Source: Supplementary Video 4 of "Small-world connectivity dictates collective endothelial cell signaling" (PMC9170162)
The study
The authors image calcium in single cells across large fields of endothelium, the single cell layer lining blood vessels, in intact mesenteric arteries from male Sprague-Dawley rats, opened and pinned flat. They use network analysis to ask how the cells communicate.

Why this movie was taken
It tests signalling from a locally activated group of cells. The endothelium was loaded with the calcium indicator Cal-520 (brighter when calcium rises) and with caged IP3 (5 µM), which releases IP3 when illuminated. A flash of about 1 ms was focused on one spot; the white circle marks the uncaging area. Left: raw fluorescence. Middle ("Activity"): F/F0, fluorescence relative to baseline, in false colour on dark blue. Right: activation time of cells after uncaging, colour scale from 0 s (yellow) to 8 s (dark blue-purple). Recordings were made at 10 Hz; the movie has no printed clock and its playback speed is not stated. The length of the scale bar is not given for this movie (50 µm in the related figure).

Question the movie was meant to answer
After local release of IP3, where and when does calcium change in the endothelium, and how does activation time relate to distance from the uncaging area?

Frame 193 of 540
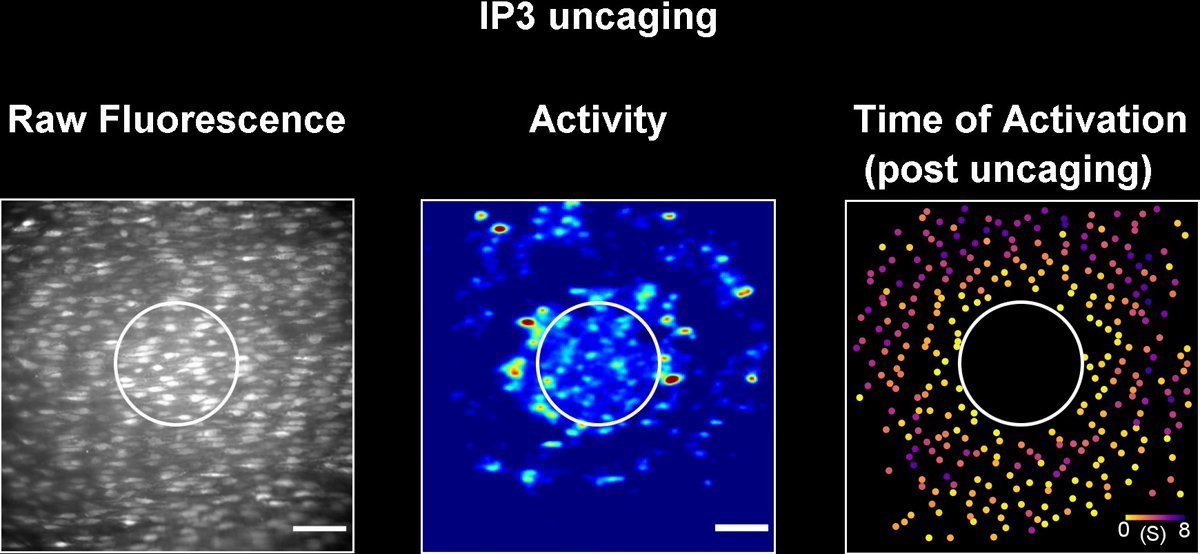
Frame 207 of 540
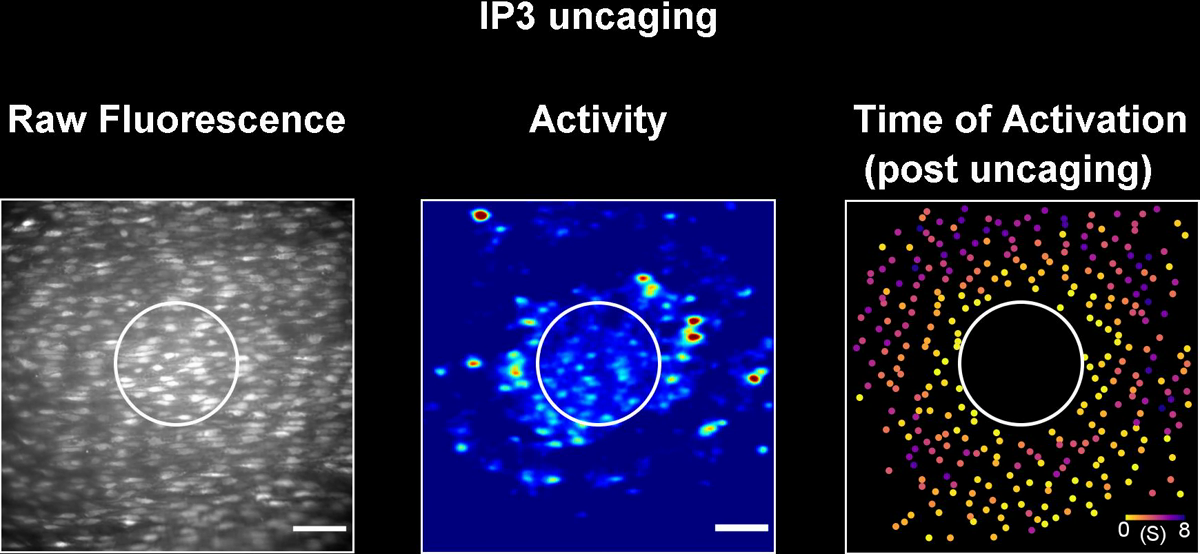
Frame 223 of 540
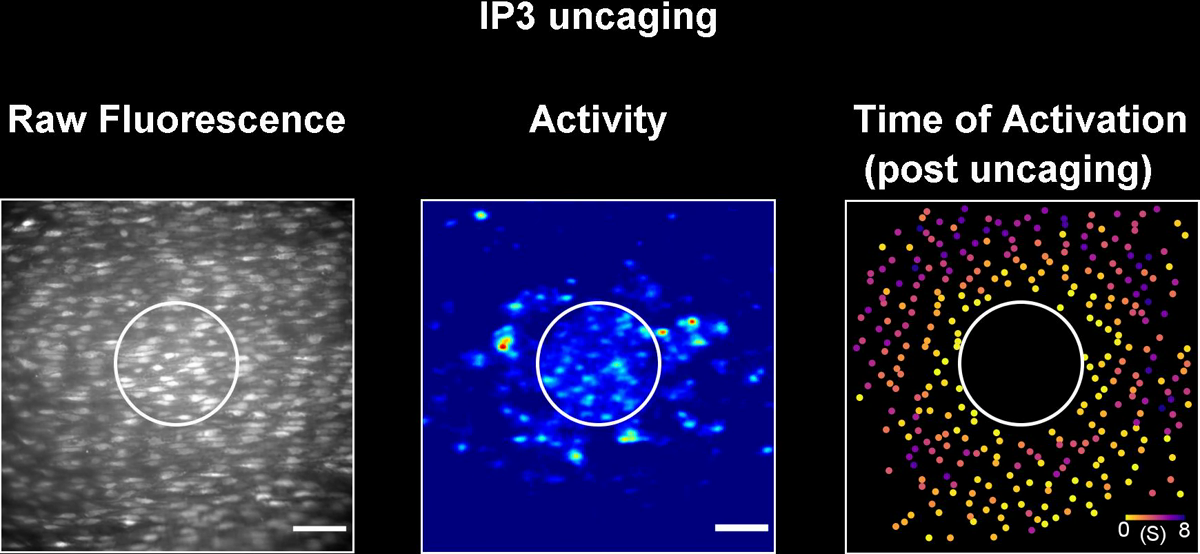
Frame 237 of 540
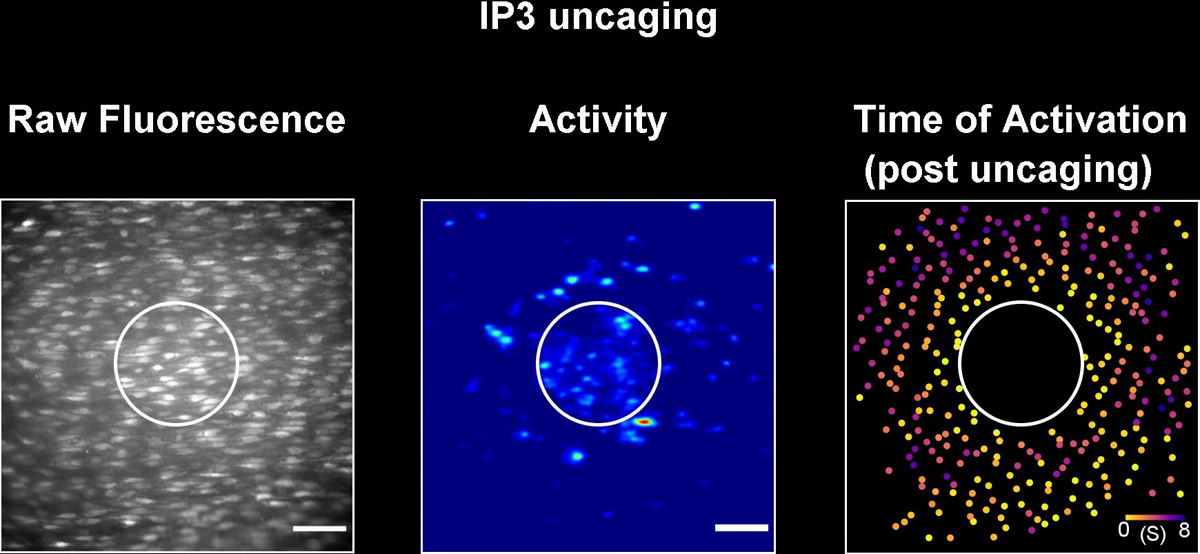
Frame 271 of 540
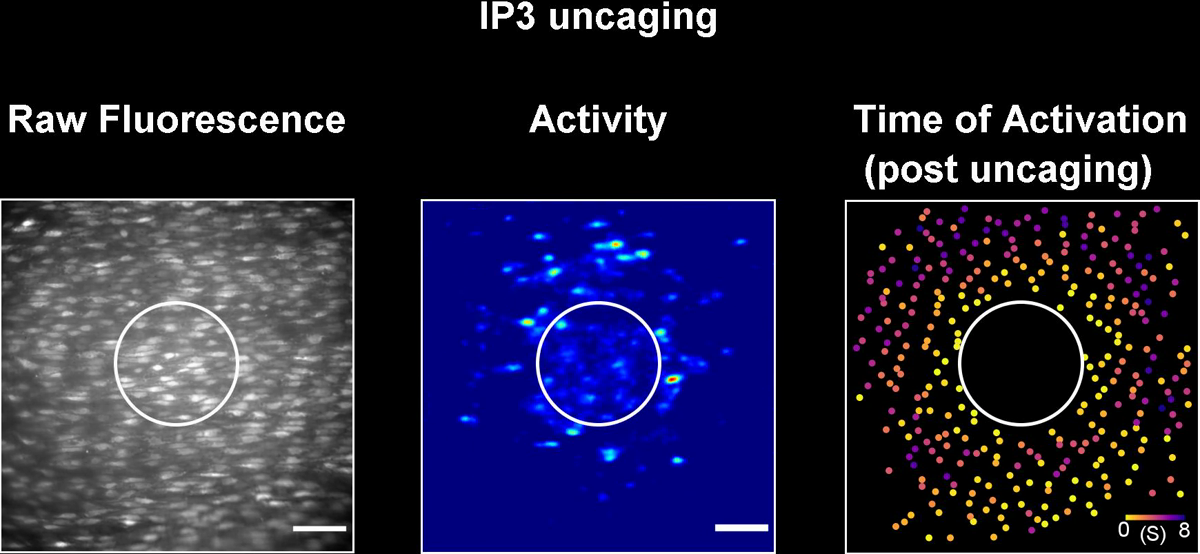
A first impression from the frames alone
Separate cells repeat at similar slow intervals of about 65-100 frames, each with its own phase, and intervals tend to lengthen. Seen: signals return at the same positions. The right rim cell is active near frames 196, 263, 349 and 440 (gaps about 67, 86, 91). The left rim cell is active near 193-197, 271 and 363 (about 76, 91). The right-flank cell is active near 201, 292 and 391 (about 91, 99). The lower-right rim is active near 235, 290-303, 379 and 440-455, where two adjacent cells may be involved. The notes treat these as individual repeaters. Taken together they look like a population with a narrow range of periods, fixed phase offsets and slowing. Times come from sampled frames, so each is good to about 10 frames. Established: IP3-driven calcium oscillations slow as the drive falls or stores refill more slowly. Inference: one flash may leave many cells under a similar, slowly decaying drive, with each cell's phase set by when it first fired.

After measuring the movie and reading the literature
Calcium pulses slow over time, farther cells slower
In one recording, after a single millisecond flash, many artery-lining cell sites outside the flashed spot kept firing calcium pulses, with gaps that grew from pulse to pulse in about four-fifths of the sites that could be tested and that were longer far from the spot than beside it.

The cause could not be tested: nothing in this movie measures IP3, stores or phospholipase C, and no other movie of the paper shows uncaging. What follows is one field, counted as sites rather than segmented cells.

A flash of caged IP3 lights up a patch of arterial endothelium and sends a calcium wave outward. The first reader saw nearby cells firing again at similar slow intervals, each with its own phase, and slowing down.

The repeats are real. The four named places show separate transients in raw Cal-520 as well as in Activity, without drift. The lower-right place is probably two touching cells, as the reader suspected. Of 147 sites outside the circle, 113 fire at least twice and 62 at least three times.

The slowing is real where it can be tested. The second interval exceeds the first in 50 of 62 sites and the third exceeds the second in 24 of 28; raw peaks agree, and so do sites spaced so that no cell is counted twice (20 of 24, 11 of 13). Pulses are more regular than random firing at a constant rate or a falling one. Missed pulses do not explain it: a detector that recovers 57 of 62 known pulses finds hidden ones in only 6 of 53 far intervals.

Two parts of the reading need changing. There is no single narrow period: 49 of 53 sites beyond 1.8 radii have a longer first interval than the near median, about 12 s against 6 s. Nor are phases independent at the start: the wave resets the cells, so rim cells fire together near frame 197 and drift apart later.

Several results limit this. Beyond 1.8 radii the gradient is not clear (rho 0.10, p=0.49). Lengthening there rests on 7 of 9 sites. A noisier raw detector lost the later steps (23 of 42). Distance and wave latency cannot be separated.

The best explanation, at about 0.6, is a drive that decays with time and is weaker far away. The reader's decaying drive is supported in form; 'similar' drive is not. That it is IP3 is inference. Slower store refilling may contribute. Agonist movies show no consistent lengthening (0 of 6 panels), though one slows in its median.

The paper plots first activation and velocity only. The nearest work, PMC12243451, shows the wave needs phospholipase C; its traces could not be viewed. Slower oscillation at lower IP3 is textbook. What remains new is the lengthening and near-to-far difference after one flash in intact artery, awaiting repeats with graded flashes and phospholipase C blocked after the first wave.

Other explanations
(1) Slower store refilling or receptor recovery at constant drive. For: lengthening within a site; one sustained-agonist panel also slows in the median. Against: near sites have the largest first response yet the shortest intervals. Not directly testable here. About 0.22 as main cause.

(2) Missed pulses. For: 13/62 ratios exceed 1.7; a hidden raw bump of at least 1 grey level lies inside the first interval in 6/53 far sites and 1/54 near sites. Against: the same detector recovers 57/62 known pulses, and splitting every such interval leaves rho at 0.54. Ratios centre on 1.2-1.4, and the end of the movie removes long intervals, which works against the finding. About 0.05.

(3) Random firing, at constant or falling rate. Against: both nulls fail. About 0.02.

(4) Returning waves or neighbour coupling set the pace. For: sites below 16 px apart share residual interval (Moran 0.66; raw 0.49). Against: that range can hold two sites in one cell, and 16-24 px gives 0.06-0.14, p 0.07-0.25. Late event times are closer between neighbours (38 against 46 frames, p=0.004), but those pairs include the same close sites. About 0.06.

(5) Stray uncaging light beyond the circle: a direct IP3 gradient needing no transfer between cells. Raw rises early in all rings, but scattered fluorescence would look the same. Not excluded; it is a variant of the main explanation.

Other causes: about 0.05.

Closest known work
Nearest: PMC12243451 (opened). Same preparation and stimulus; the wave needs regenerative IP3 production and is blocked by U73122, with little role for gap-junction IP3 diffusion. Passages read analyse first peaks and spread. Its Methods list 'frequency' as extracted, and it shows single-cell trace panels I could not view, so later pulses may be visible there. Left as new: the interval growth and the near-to-far difference in interval.

PMC9328419 (opened): same uncaging; amplitude and spread scale with light; no interval analysis in passages read.

PMC6891240 (opened): caged IP3 in the same artery; counts oscillations, mainly to acetylcholine.

PMC6409003 (opened): corneal endothelial wound wave; the number of peaks rises with distance to rows 7-10, the opposite trend.

PMC2928752 (opened): astrocyte model, IP3 decays with distance and pulse frequency can fall along a chain; theory.

PMC3531288 (opened): endothelial chains, refractory at least 17 s; no repeated oscillation in passages read.

Slower oscillation at lower IP3 is established knowledge. The search covers titles and abstracts of open papers only.

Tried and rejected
- Drift: 0.0 px.
- Display-only effect: pulses are clear in raw. A permissive raw-derivative detector weakened the result (23/42 at interval 3 to 4; no correlation between successive intervals) but gave 78 false events before the flash, so raw peaks with prominence thresholds replaced it.
- Same cell counted twice: results hold at 18 and 26 px spacing.
- Hidden pulses and a falling random rate: tested with a positive control and a null; neither explains the result.
- A smooth distance-period map: dropped, because the gradient is not clear beyond 1.8 radii.
- Neighbour synchrony: cannot be separated from two sites on one cell.
- Inside the circle: raw saturates (14.5% of pixels at frame 140) and raw resolves a second pulse in 1 of 23 or so sites; Activity gives a first interval near 48 frames in 22 sites. Not relied on.
- Agonist movies as a strict control: different stimulus, field and duration.

